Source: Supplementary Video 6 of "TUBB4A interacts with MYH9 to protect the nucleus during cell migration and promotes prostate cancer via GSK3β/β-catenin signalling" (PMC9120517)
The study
The authors use CRISPR/Cas9 to knock out TUBB4A, a beta-tubulin family member, in human prostate cancer cell lines, and test what this does to cell growth, migration and tumour formation.

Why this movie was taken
It is one of three matching scratch assays in DU145 cells: scramble control (Video 5), knockout line KO1 (this one) and knockout line KO2 (Video 7). Cells are in a 6-well plate at 37°C, 5% CO2, on an automated live-cell imager (Lionheart FX). Single panel, greyscale, no fluorescent marker mentioned; the dark vertical band is the scratch, with cell layers on both sides. A yellow line follows the border of the cell-covered areas; the paper does not explain it. The printed clock runs from 0:00 to 24:00 (24 h in total); the interval is not stated, but 26 frames suggest about one per hour. Printed scale bar 1000 µm.

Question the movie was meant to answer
How do DU145 cells lacking TUBB4A behave at the edges of a scratch over 24 h, and does the gap change?

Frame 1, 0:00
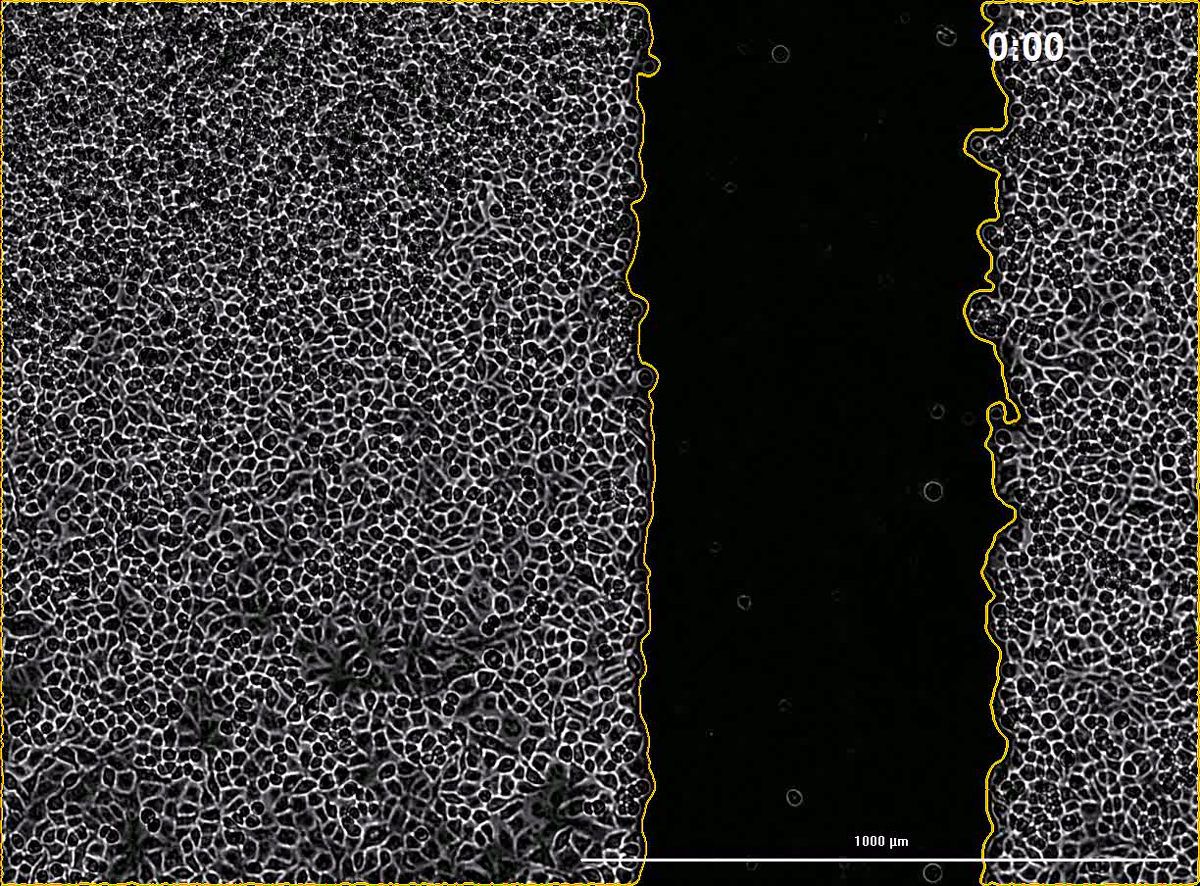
The system is a confluent sheet of DU145 cells, an epithelial-like human prostate carcinoma line, here lacking TUBB4A, one of several beta-tubulin isotypes that pair with alpha-tubulin to build microtubules. In epithelial sheets generally, a scratch removes neighbours and contact inhibition, so border cells polarise toward the space, push out actin-driven lamellipodia, grip the substrate through integrin adhesions and pull followers along by their cell–cell junctions. Microtubules support this by directing vesicle traffic, turning over adhesions and positioning the nucleus and centrosome. The test is whether cells can still do this without TUBB4A; other isotypes probably still supply a working microtubule array, so any defect could be partial. Division could also help fill the gap over 24 h, so closure alone will not isolate motility.

At 0:00 the cells have not yet responded. Both sheets are tightly packed, with small polygonal cells outlined by bright borders, and they face each other across roughly 580 µm of almost bare substrate. The margins are blunt: border cells are compact, with no spread lamellae or leader cells visible. The few bulges hold rounded cells and clumps, probably dislodged by the scratch, and the isolated round bodies in the gap are likely detached cells or debris.

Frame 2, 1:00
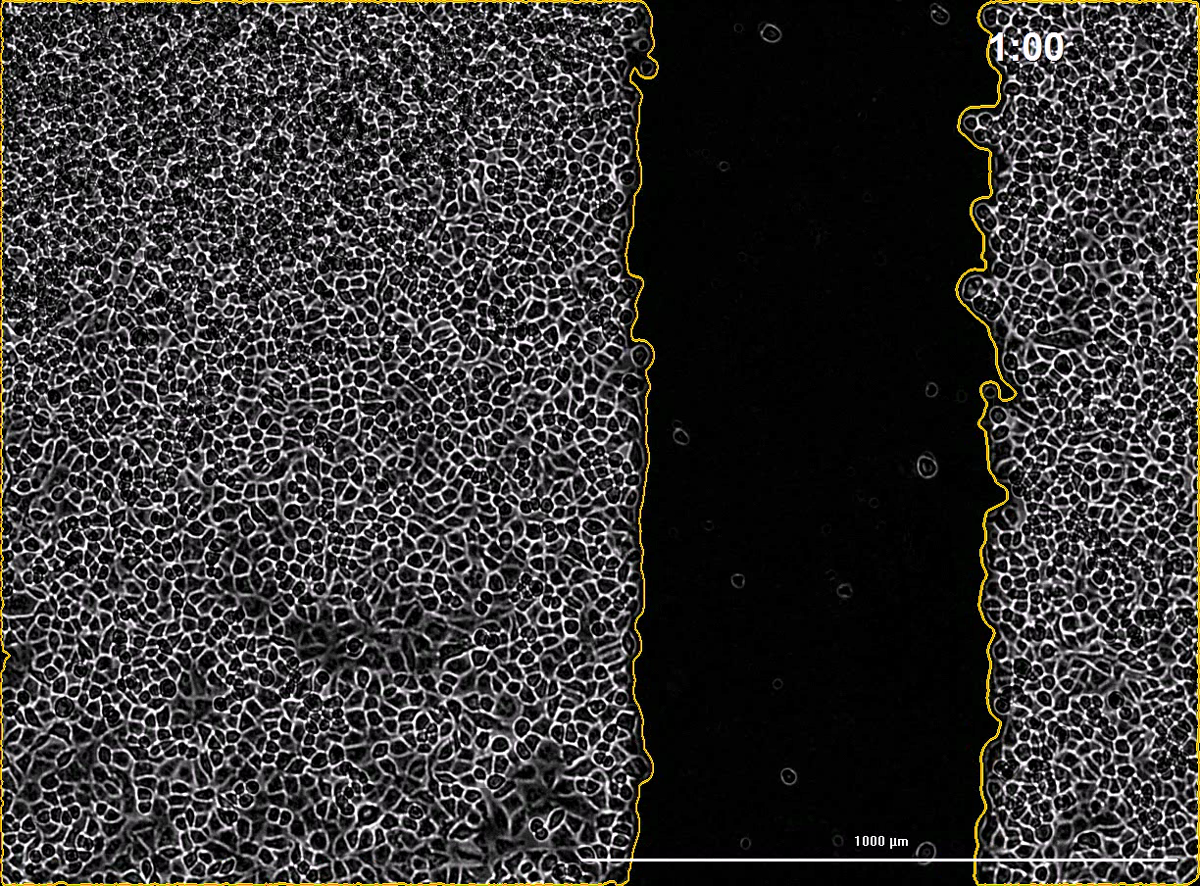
The knockout sheets have not begun measurable closure in the first hour. Both margins shift the same way along with the rest of the field, which is stage drift rather than migration, and the gap between them stays near 580 µm. Border cells are still compact, without obvious lamellae or leader cells, and most of the rounded cells perched on the margins persist. In scratch assays generally, border cells may need time to repair damage, rebuild adhesions and polarise. In the scramble control, however, border cells already spread thin, flat margins by 1:00 and the gap narrows by about 25 µm, so this lag is not simply what DU145 cells do after a scratch; the second knockout line also barely moves. Loss of TUBB4A could delay polarisation, but the knockout sheets are also more crowded.

The cells inside the sheet are not static. In the loosely packed patch behind the larger sheet's margin, radially stretched cells now look more polygonal, with clearer outlines, probably through local spreading and neighbour rearrangement, though a focus change could contribute. Several round bodies in the gap keep their positions relative to the sheets, so they have probably settled on the substrate, but they have not visibly spread.

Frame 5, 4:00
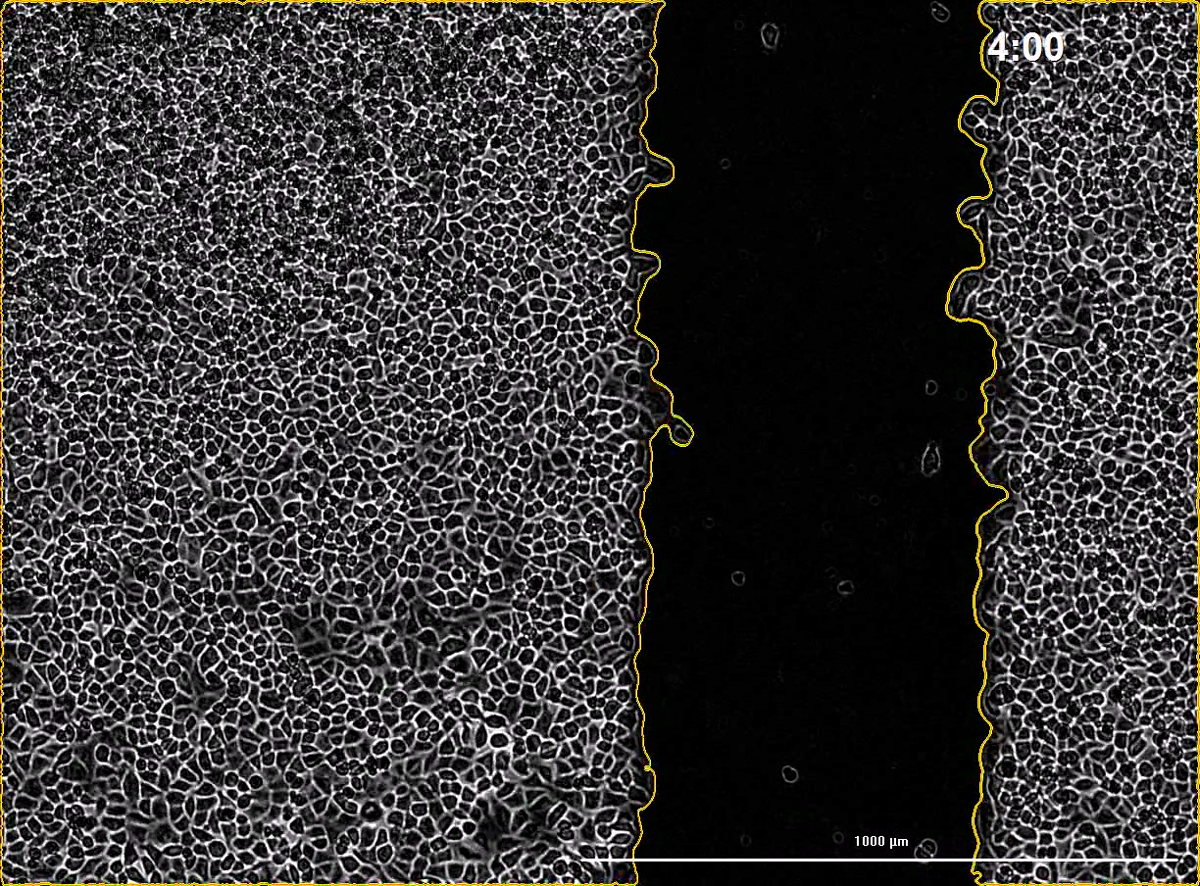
The knockout sheets have left the lag phase, but unevenly: a few groups of border cells now push into the gap while most of the front has barely moved. On the larger sheet, two lobes that were absent at 1:00 reach roughly 50–60 µm ahead, and the border facing them carries a new low-contrast bulge. Their faint, flat look fits thin lamellae, probably actin-driven, so losing TUBB4A has not abolished protrusion. Elsewhere the margins have gained perhaps 10 µm, and the average gap is still about 550–560 µm. Bodies in the gap hold position, so this is not stage drift. The furthest projection overstates the advance, because an extending lobe has met a round body already lying there and the outline now includes it.

Two other bodies in the gap became elongated and angular, one changing orientation from hour to hour, so they are probably living, attached cells rather than debris. By the same time the control gap has narrowed by about 115 µm, along most of its length and with border cells elongated toward the gap, against about 25 µm here. The knockout front is therefore slower and patchier, though one field per line does not make TUBB4A loss the only explanation.

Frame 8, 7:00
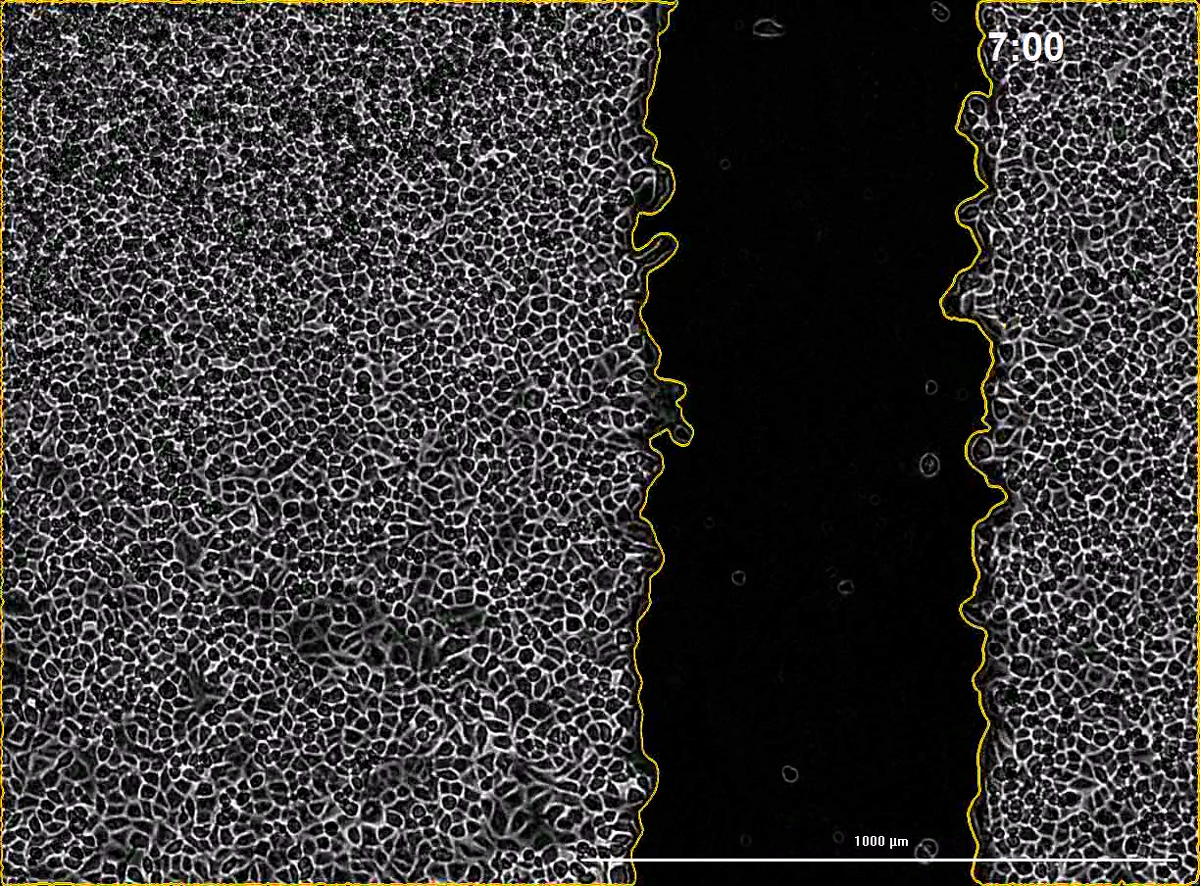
The knockout front is still advancing through local outgrowth rather than as a sheet. Small groups of border cells are probably polarising into leaders, while their neighbours stay compact, held by junctions or not yet protruding. One lobe on the larger sheet has stretched into a narrow finger still joined to the margin, its tip gaining about 30 µm in three hours. The lobe above it broadened rather than lengthened, and the one touching the round body widened into a flat, low-contrast patch, as expected of spreading lamellae. New, modest bulges appear on both margins, but the gap averages roughly 540–550 µm, so net closure remains slow.

One cell in the gap turned its long axis across the scratch, while another rounded up by 5:00 and stayed round; mitosis or weakened adhesion could explain this, but no division is visible. In the loose patch behind the larger front, cells keep their broad, faint outlines while rearranging, probably staying flattened where crowding is lower.

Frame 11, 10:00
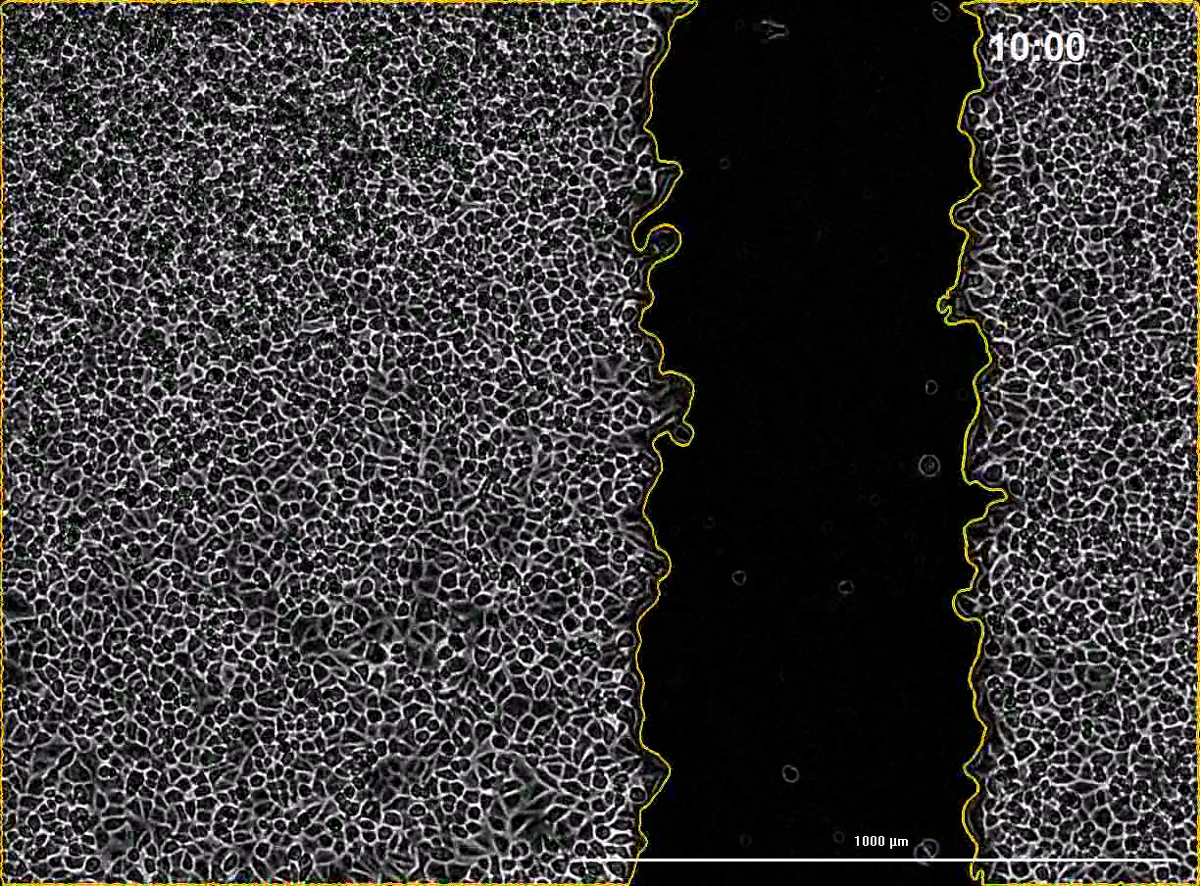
The knockout front is becoming more collective on the smaller sheet, where cells between the earlier bulges are catching up. Several hollows have filled, and one rounded cell that stood out on the margin now lies within a straighter border, probably because its neighbours spread and followed. The gap averages roughly 520–530 µm, so closure remains slow but has not stalled; a narrow notch in that front has not filled.

On the larger sheet, outgrowth is mixed. Where the densest part of the sheet meets the edge of the field, a new projection gains about 30 µm at its tip, and the margin beside it slopes out with it, so more than one cell is probably involved. Elsewhere leaders are less productive. The finger's tip swelled into a rounded head by 9:00 with little forward gain, as if its lead cell lost traction or polarity; mitotic rounding is possible, but no daughters appear. The lobe above became a pointed wedge, while the flat patch drew level with the round body it had met.

An isolated cell in the gap stays elongated across the scratch, so single cells still polarise. Behind the larger front, the loose patch keeps filling in gradually as its cells rearrange.

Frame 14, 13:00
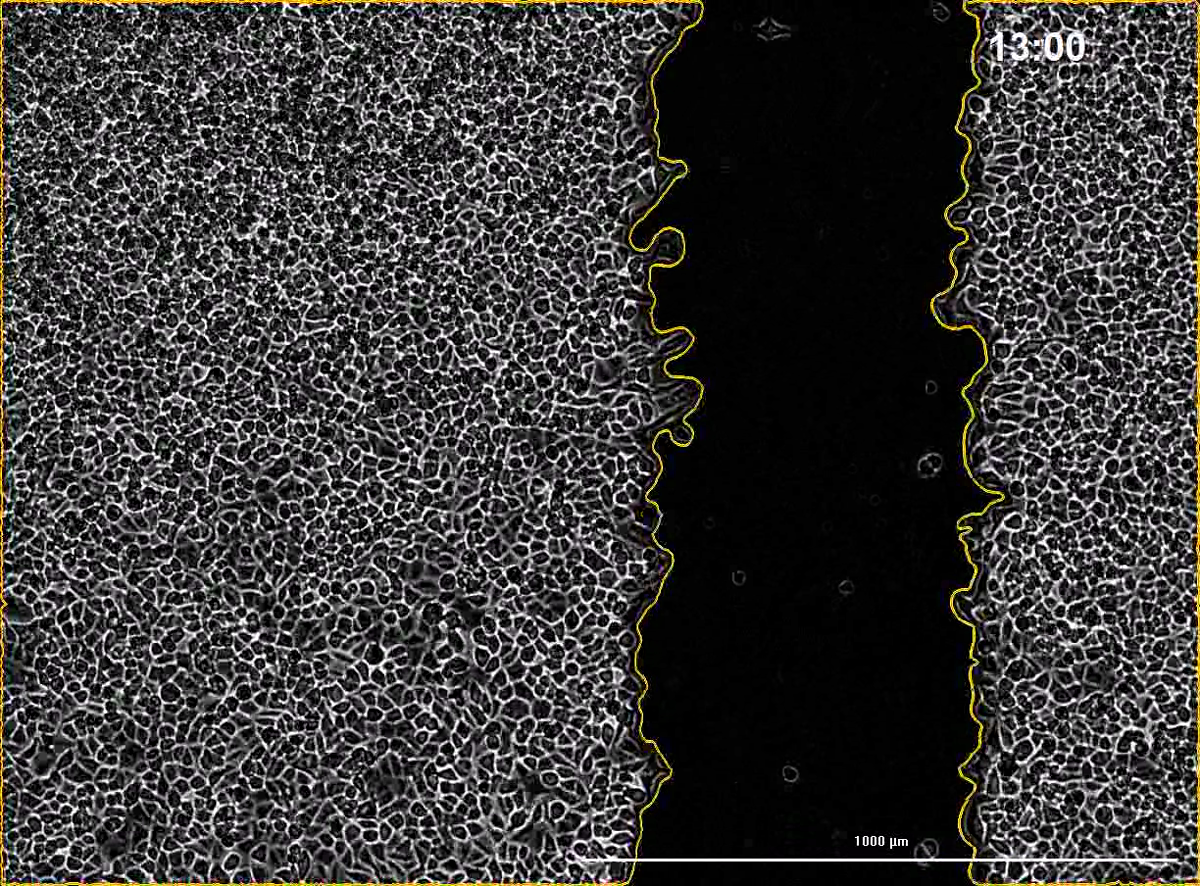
The knockout front is still led by local outgrowth, and cells behind its most active stretches now seem to be drawn in. At the edge of the field, the larger sheet's projection widens into a lobe several cells broad and reaches about 80 µm beyond its 1:00 border, the furthest advance on this front. Lower on the same sheet a second protrusion emerges beside the flat patch, mostly between 10:00 and 12:00, reaching some 50-60 µm beyond the earlier border. The patch itself gains about 15 µm and now leads the round body it had met. Behind these two, cells have lengthened toward the gap, probably coupled to the leaders through junctions; in other epithelia followers can also pull on future leaders before they protrude (PMC6110746), so the direction of cause is open. Most other stretches gain 10 µm or less and the notch persists, so the gap averages about 510-520 µm.

The finger's swollen head has persisted since 9:00 without daughters, making ordinary mitosis less likely than stalled polarity, though prolonged mitosis remains possible. The isolated cell is now tapered at both ends but barely moves, as if neither end dominates. Near the smaller front, the rounded cell in the gap acquires a cleft from 11:00, probably early division or blebbing. Weaker microtubule guidance could underlie the stalls, but that is a guess.

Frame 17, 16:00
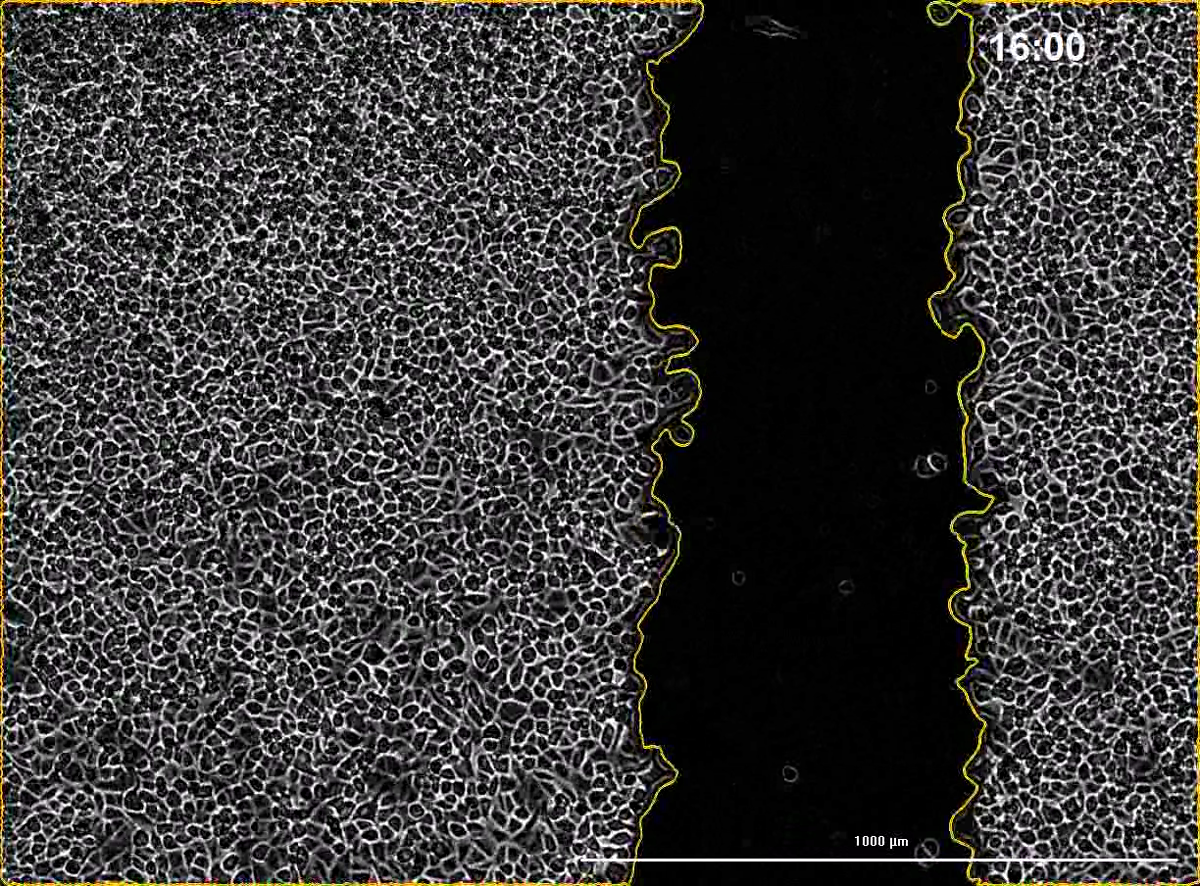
The knockout fronts have slowed further, and closure now depends more on followers filling in than on leaders extending. On the larger sheet, the second protrusion gains only a few micrometres, the flat patch does not gain and the finger's swollen head stays put. The lobe at the edge of the field also stops gaining, but it becomes fuller as rows of compact cells occupy it, the clearest case of followers moving in behind an outgrowth. The pointed wedge draws back about 10-15 µm as its neighbours fill the hollow beside it, as expected if a lead cell loses grip while junctions keep it tied to the sheet. The notch across the gap becomes about 15 µm shallower. The gap averages roughly 500-510 µm; the outline overstates progress where it encloses a dark pocket in the larger front and a body already lying by the smaller one.

The isolated cell has lengthened into a spindle, so it sustains one axis, though it barely travels. Near the smaller front, the clefted round cell became a clear touching pair by 14:00, probably by division, although blebbing or fragmentation could look similar.

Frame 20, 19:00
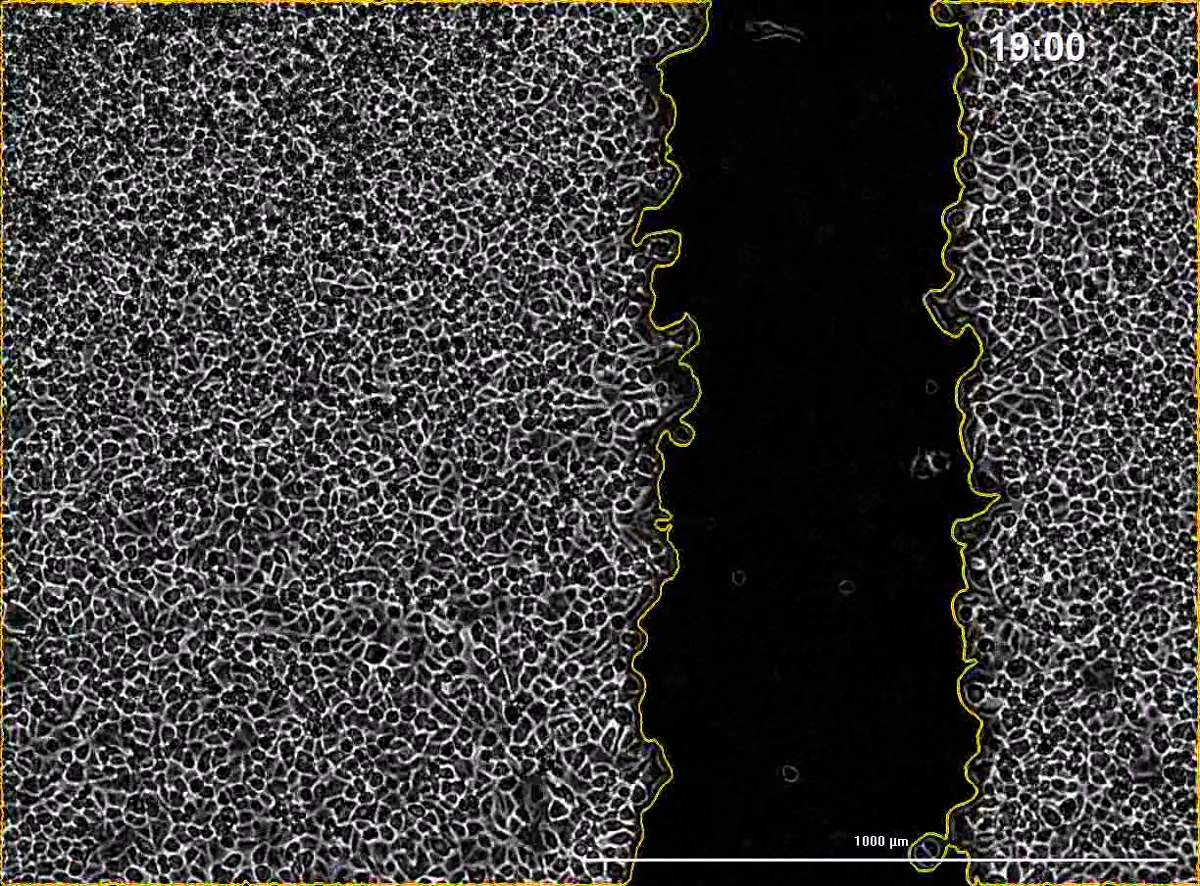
The knockout fronts are still mainly consolidating, as followers fill the spaces between leaders while most leading tips barely advance. On the larger sheet, the cleft between the second protrusion and the flat patch closes by about 18:00, joining two outgrowths into one broad lobe whose foremost edge hardly moves. The cell-filled lobe at the edge of the field is the exception there, pushing on by about 10 µm. The dark pocket at that margin shrinks to a small indentation, so cells are now occupying space the outline had already counted. Lateral spreading and crowding from behind probably drive this, although division may contribute. The finger's head remains stalled, while the broad lobe on the smaller sheet gains only about 10-15 µm. The notch has not continued filling, and the gap averages roughly 490-500 µm; newly enclosing a body near the smaller front overstates its advance.

The touching pair becomes angular and irregular by 19:00, as expected if two daughters were re-spreading after mitosis, but blebbing or fragmentation remains possible. The isolated spindle stays polarised without travelling.

